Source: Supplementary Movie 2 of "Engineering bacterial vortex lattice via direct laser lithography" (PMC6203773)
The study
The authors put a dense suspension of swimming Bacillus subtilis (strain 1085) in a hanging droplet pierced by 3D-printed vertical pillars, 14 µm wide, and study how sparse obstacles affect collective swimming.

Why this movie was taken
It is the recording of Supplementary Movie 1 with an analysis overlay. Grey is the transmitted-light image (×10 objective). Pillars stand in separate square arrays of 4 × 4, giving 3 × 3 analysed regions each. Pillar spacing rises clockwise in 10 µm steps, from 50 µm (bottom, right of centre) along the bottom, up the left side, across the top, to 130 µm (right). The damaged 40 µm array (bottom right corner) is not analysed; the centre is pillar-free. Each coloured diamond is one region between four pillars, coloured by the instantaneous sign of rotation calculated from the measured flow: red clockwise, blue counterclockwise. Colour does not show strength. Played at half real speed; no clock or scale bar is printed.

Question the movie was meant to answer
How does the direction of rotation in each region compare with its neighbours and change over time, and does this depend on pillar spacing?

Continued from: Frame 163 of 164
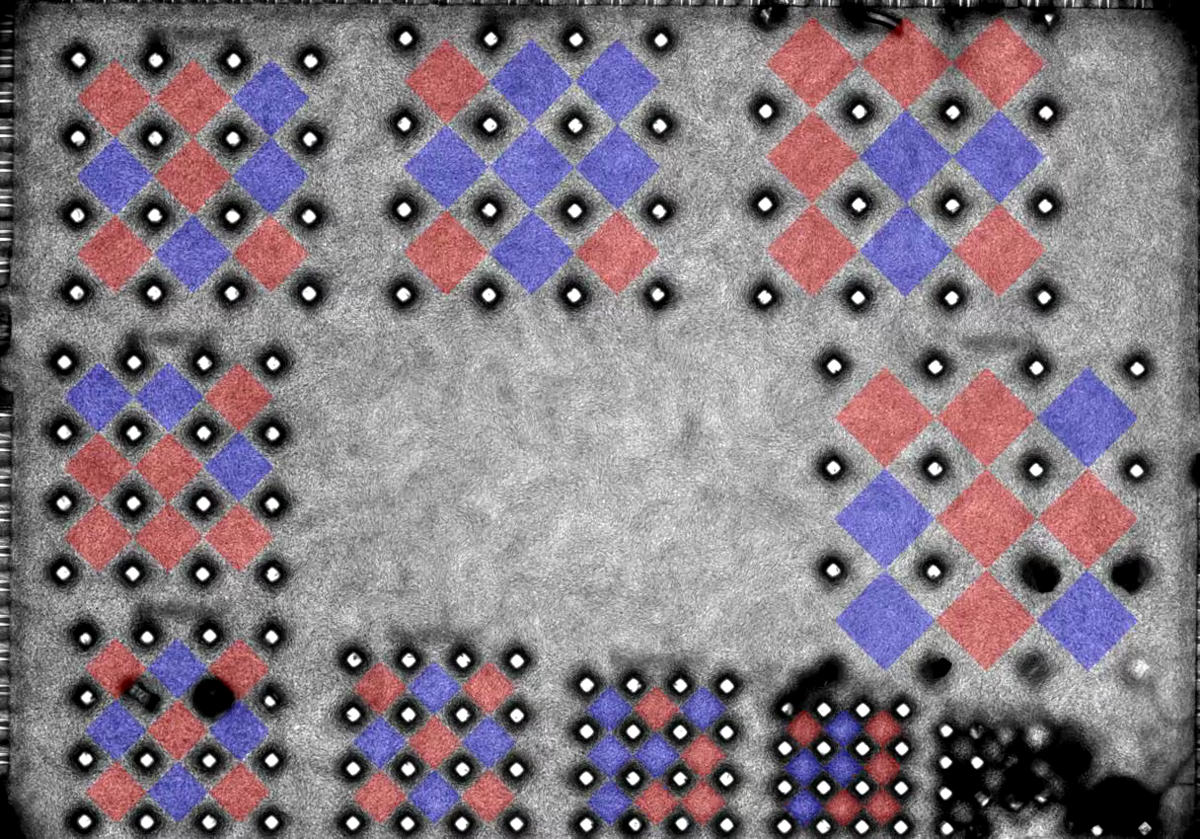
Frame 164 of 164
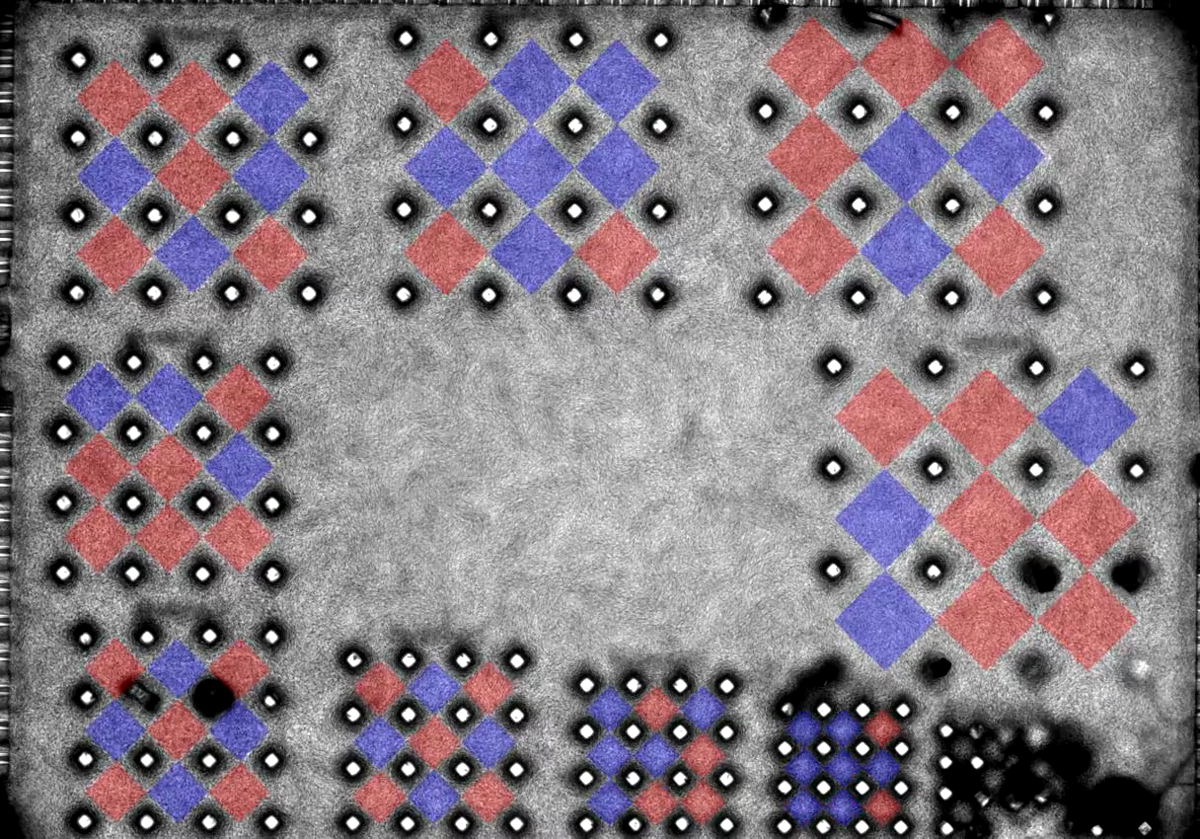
The swimming cells show no reversal from 60 to 120 µm in this single-frame step, so the 70 and 80 µm checkerboards survive to the last frame, while sign flips occur only at the two extremes of spacing.

At 50 µm three regions turn counterclockwise at once, leaving two whole columns turning together. Flow between these tight pillars is only about a fourteenth of the pillar-free speed and the rotation of these regions is close to zero, so the joint switch is probably noise around no rotation rather than one larger swirl taking hold. At 130 µm a corner switches to match both its neighbours, which gap coupling should oppose, so a loosely held or roaming swirl is more likely. With no later frame, I cannot tell lasting reversals from flicker.

Across the movie, alternation holds best at intermediate spacing. In the pillar-free centre, oppositely turning swirls lie roughly 80–100 µm apart, close to these spacings, consistent with pillars pinning swirls near their natural size and tighter pillars damping them.

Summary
Densely packed *Bacillus subtilis* cells, driven by their flagella, swim collectively as a turbulent living fluid. In the pillar-free centre, swirls rearrange without a lattice; oppositely turning ones lie roughly 80–100 µm apart. Pillars slow the flow and probably seat swirls between them; opposite neighbours then carry cells the same way through their shared gap, whereas same-handed neighbours shear.

With no clock, times are frame numbers. At 80 µm, all nine swirls alternate from frame 1, apart from one side swirl that slips at 104 and recovers by 109. At 70 µm, one corner settles at frame 7, completing an alternation seen to the end. At 60 µm, a checkerboard appears only at frames 3–7; one outer row is then often out of step, and order nearly collapses by frame 138 and partly returns by 151. At 90 µm, full alternation lasts from 111 to 120. At 50 and 120 µm a checkerboard is completed only briefly (81–82 and 107–110), and at 100, 110 and 130 µm never.

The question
Rotation depends on spacing, in both pattern and persistence. Neighbours oppose each other steadily at 70 and 80 µm (frames 45, 84, 127 and 164). The mean product of neighbouring signs, −1 for a perfect checkerboard and 0 for none, is −0.99 at both, −0.38 at 60, −0.30 at 90, −0.26 at 100, −0.23 at 50, and between −0.13 and −0.02 from 110 to 130 µm. The 50 µm array is therefore not random: its middle row alternates in two-thirds of frames, but its flow is only about 7% of the pillar-free speed, so signs there flicker.

The movie answers the question clearly for direction and persistence, but only partly for why. It has one array per spacing, few regions, and no display of rotation strength. In larger lattices (Supplementary Movie 4) alternation again peaks at 70 µm (−0.90), with 60 µm (−0.82) and 80 µm (−0.74) close behind, so the weak order at 60 µm here may not be typical. Several pillars at 130 µm and the outer row at 120 µm look damaged or obscured. So do two pillars at 80 µm, where order holds regardless.

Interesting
First, both checkerboards seem possible: the centre swirl is clockwise at 70 and 80 µm, but usually counterclockwise at 60 µm, and two separate 2 × 2 arrays in Supplementary Movie 9 mostly hold opposite patterns. Cell chirality may therefore not choose the handedness, but a mild bias remains possible; a later study of isolated wells used matching top and bottom surfaces to remove one [PMC11929451]. Refilling the same device many times and counting each pattern would test it.

Second, the same outer row at 60 µm repeatedly falls out of step (frames 45 and 127). This could be a boundary between two checkerboards, or flow along the droplet edge. A permanent pillar flaw is less likely, because flow measured in the second half of the recording (Supplementary Movie 1) completes the 60 µm checkerboard in about a quarter of frames. Rotating or enlarging the array would separate these.

Third, a side swirl that slipped at 80 µm barely crossed zero rotation and recovered within five frames, while one at 90 µm reversed fully and stayed reversed from 121 to the end; in the longer recording it returns near frame 186. Restoring coupling may weaken as gaps widen. In Supplementary Movie 9, isolated squares change sign two to three times as often as regions in a 5 × 5 array, supporting stabilisation by neighbours. Isolated wells slightly too wide for one vortex also reverse on their own [PMC11929451], so neighbours are not needed for reversal. Varying cell length or swimming speed could test whether natural swirl size sets the best spacing.

